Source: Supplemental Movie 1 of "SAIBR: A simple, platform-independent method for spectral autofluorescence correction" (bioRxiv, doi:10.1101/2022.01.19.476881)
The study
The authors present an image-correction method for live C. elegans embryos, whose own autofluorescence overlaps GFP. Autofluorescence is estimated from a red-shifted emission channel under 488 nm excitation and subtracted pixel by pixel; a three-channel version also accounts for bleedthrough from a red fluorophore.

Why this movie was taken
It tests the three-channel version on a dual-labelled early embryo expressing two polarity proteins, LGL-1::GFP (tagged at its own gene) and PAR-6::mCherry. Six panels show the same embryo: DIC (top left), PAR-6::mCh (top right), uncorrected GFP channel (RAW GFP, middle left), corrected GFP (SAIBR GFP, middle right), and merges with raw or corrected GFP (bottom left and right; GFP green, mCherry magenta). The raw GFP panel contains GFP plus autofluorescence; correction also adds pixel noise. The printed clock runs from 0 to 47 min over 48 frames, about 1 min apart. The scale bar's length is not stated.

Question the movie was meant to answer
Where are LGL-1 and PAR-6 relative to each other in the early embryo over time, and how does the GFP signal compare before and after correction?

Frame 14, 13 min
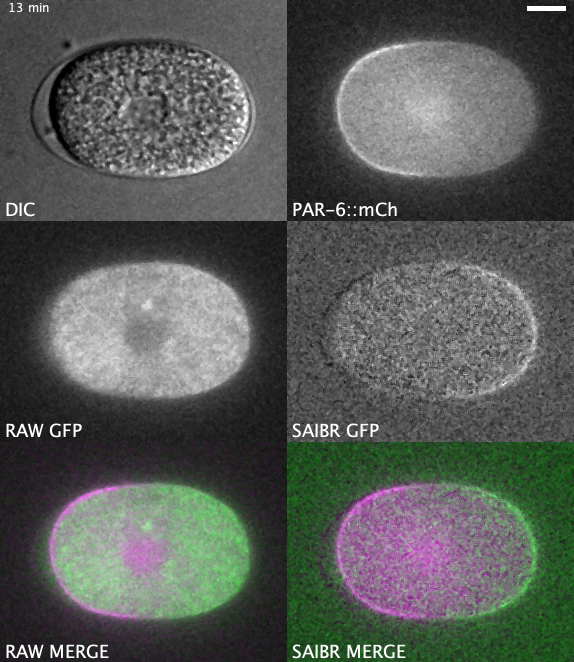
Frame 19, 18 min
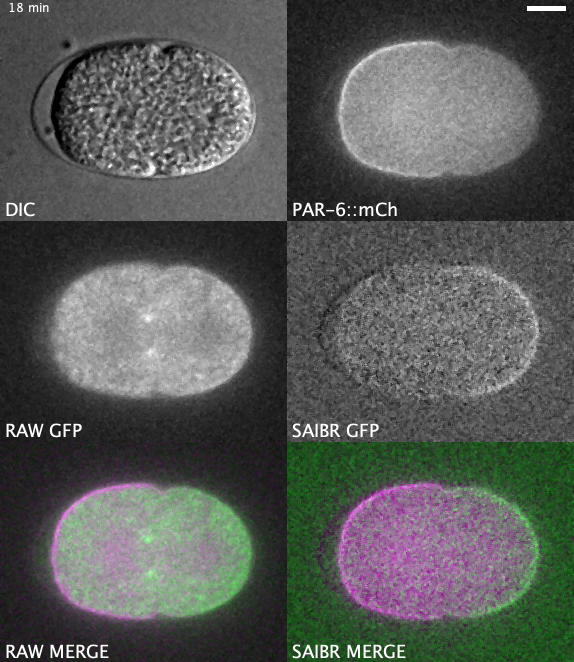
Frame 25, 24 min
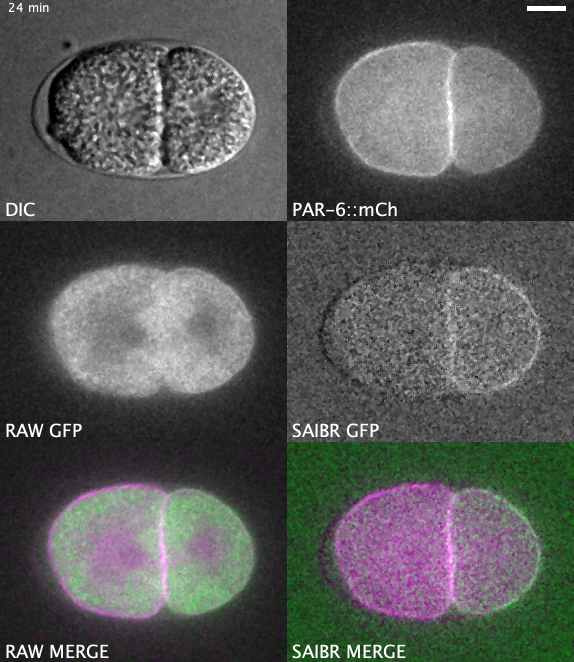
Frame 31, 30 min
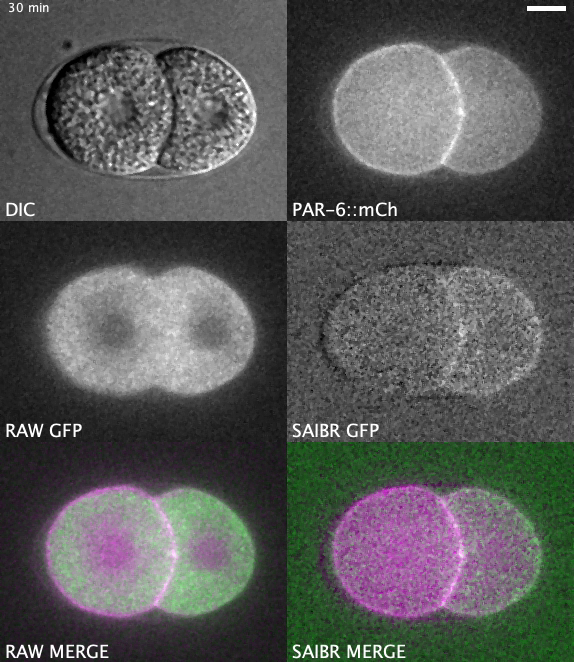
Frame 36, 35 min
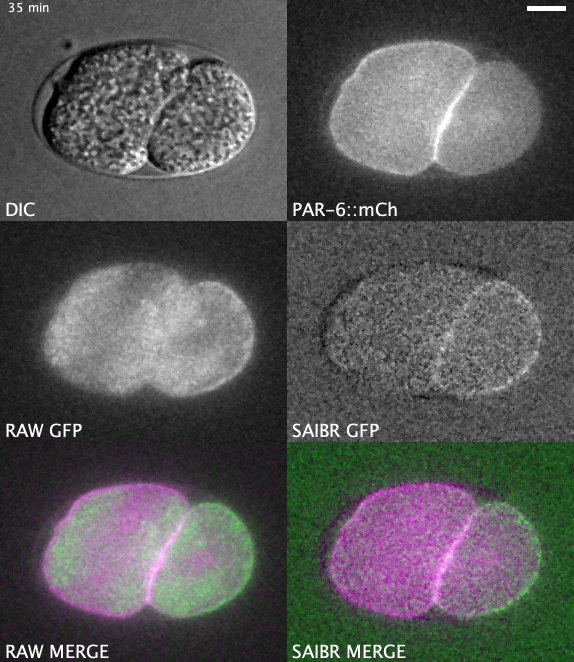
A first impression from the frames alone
Membrane LGL-1 rises and falls with the cell cycle. Frames: the posterior rim is strong at 12 to 15 min, weaker through cytokinesis, lowest at about 27 to 28 min when a faint PAR-6 rim is on P1's outer membrane, and strong again at about 34 min as P1 enters mitosis. Recovery argues against simple photobleaching. Established: other posterior proteins and PAR-6 follow CDK-1 activity in these cells. Inference: LGL-1 may be in the same cycle, either directly or through PKC-3 returning to the membrane. In this single embryo, changes in focus or curvature could contribute.

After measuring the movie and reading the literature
Worm LGL-1 dips at the membrane between divisions
In the one worm embryo filmed, the polarity protein LGL-1 is strongest on the rear membrane around the first mitosis, fades to about half by the middle of the next cell cycle, and partly returns as the daughter germ cell enters mitosis; what causes this was not tested.

This rests on one embryo, without a chromatin or membrane marker and without any perturbation. The cause of the change is therefore untested.

LGL-1 is a posterior polarity protein of the worm zygote, opposed by PAR-6/PKC-3. The first reader saw its membrane signal fall after the first mitosis and return before the second. I measured the outer posterior rim against nearby cytoplasm in every frame.

The pattern is there, in 1 of 1 embryo and 4 of 4 sectors of its posterior arc. In corrected GFP the rim is about 55 grey levels at 12-15 min, 39 during cytokinesis, 25 at 27-28 min and 44 at 34 min. It never disappears, and recovery is incomplete. The AB outer membrane shows no recovery. PAR-6 on P1 runs roughly the other way, peaking at 26 min and gone by 33 min, when it enters the nuclear area, an indirect sign of nuclear envelope breakdown; the relation is only marginal within 20-35 min.

The recovery is the stronger half. Uncorrected GFP shows it too, rising from about 1 to 15 while AB changes little, and a sharp raw rim is visible from about 33 min. The first fall is weaker. Raw GFP shows only a non-significant dip with an earlier minimum, and a wider raw measure shows none. The implied autofluorescence edge shifts by a few pixels. To test that, I measured signal area across the edge at both ends: the posterior loses 277 units on average and AB loses 75, so about a quarter may be global; a local posterior shift is not excluded. Bleedthrough fails, because the stronger PAR-6 rim in AB leaves little trace. Bleaching cannot give recovery. Focus is unlikely but not excluded.

Figures 1, 2, 4 and S1 show LGL-1 only as stills or averages, and Table S1 has no measurements. The nearest paper I opened, PMC13170641, reports that PAR-1 and CHIN-1 load at mitotic entry, fall at anaphase, repeat this in P1 and depend on CDK-1, while PAR-6 loads in young P1 and clears at mitosis. LGL appears there only in references. What is left as new is one embryo's evidence that LGL-1 has the same phase. CDK-1 control is inference; returning PAR-6/PKC-3 could be displacing it. One contrast makes follow-up worthwhile: fly Lgl is reported to leave the cortex at mitosis through Aurora kinases (abstract).

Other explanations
1. Autofluorescence edge or registration effect. The implied autofluorescence edge moves 2-5 px relative to the rim between 12-15 and 26-29 min on slopes of 6-8 levels/px, enough in principle to produce most of the first fall; that estimate is partly circular because a bright rim pulls the edge inward. Added control: AB edge area falls by a mean of 75 against 277 at the posterior, and granule correlation between raw and corrected panels stays centred at zero shift in all six windows (this correlation is dominated by shared noise, so it is weak evidence). A uniform shift therefore explains about a quarter; a shift confined to the posterior is not excluded. About 15% as main cause of the first fall, 7% for the recovery, where the edge moves 0.2-0.8 px in the suppressing direction.
2. mCherry bleedthrough. In AB a PAR-6 rim of 38 goes with corrected GFP of 8.5, and PAR-6 falling by 20 with GFP falling by 2: small and the wrong sign. About 3%.
3. Photobleaching. Corrected cytoplasm stays at 21-32 to 35 min and the rim recovers. May help make recovery incomplete; 3% as the whole account.
4. Focus or curvature. Corrected rim width 2.1-3.0 px throughout 12-35 min; P1 DIC sharpness 19.0, 18.0, 18.1 does not recover with the rim; contour radii change by about 1 px. No membrane marker, so 10%.
5. Granule exclusion or spindle-pole position changing the reference, mainly in raw GFP. About 7% for the recovery.
6. Dilution over new P1 membrane: may help the fall, cannot give the recovery.

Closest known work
NEAREST, opened: PMC13170641 (preprint PMC12632793 by keyword). Same: zygote and P1, same phase, PAR-6 opposite. Differs: proteins are PAR-1 and CHIN-1, with CDK-1 inhibition and several embryos; keyword search found LGL only in its references; its supplements were not available to me. Left as new: only that LGL-1 appears to show the same phase, in one embryo.
PMC4291145 (not opened; abstract): fly Lgl moves to the cytoplasm at mitosis through Aurora A/B; opposite sign.
PMC11996676 (not opened; abstract): aPKC-Par6 captures and phosphorylates Lgl; possible indirect mechanism.
PMC13015541 (opened by keyword): LGL-1 antagonises aPKC; no LGL-1 membrane cycle in passages read.
PMC9445497 (opened by keyword): published source paper.
PMC7859328 (opened by keyword): PLK-1 review; no LGL hit.
PMC4319824 (not opened; abstract): CDK-1 and B cyclins promote PAR-6 stabilization.
Hoege 2010 and Beatty 2010, the founding LGL-1 papers, did not come up in the searches and were not read; they may already mention LGL-1 levels over the cycle.

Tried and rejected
Mask-only radial profile with one empty distance bin and contour drift, replaced by per-ray contours. Step-plus-Gaussian fits to PAR-6 and raw GFP were unstable (areas at the -500 bound). Peak-picking gives the same posterior course but reads 5-27 from noise at the anterior. The first fall in raw GFP was weak, p=0.19, and absent in the wider raw measure. The AB edge-area control also falls, by about a quarter as much. The P2 repeat was not counted. My first title, that LGL-1 leaves the membrane, was too strong: a rim remains throughout.

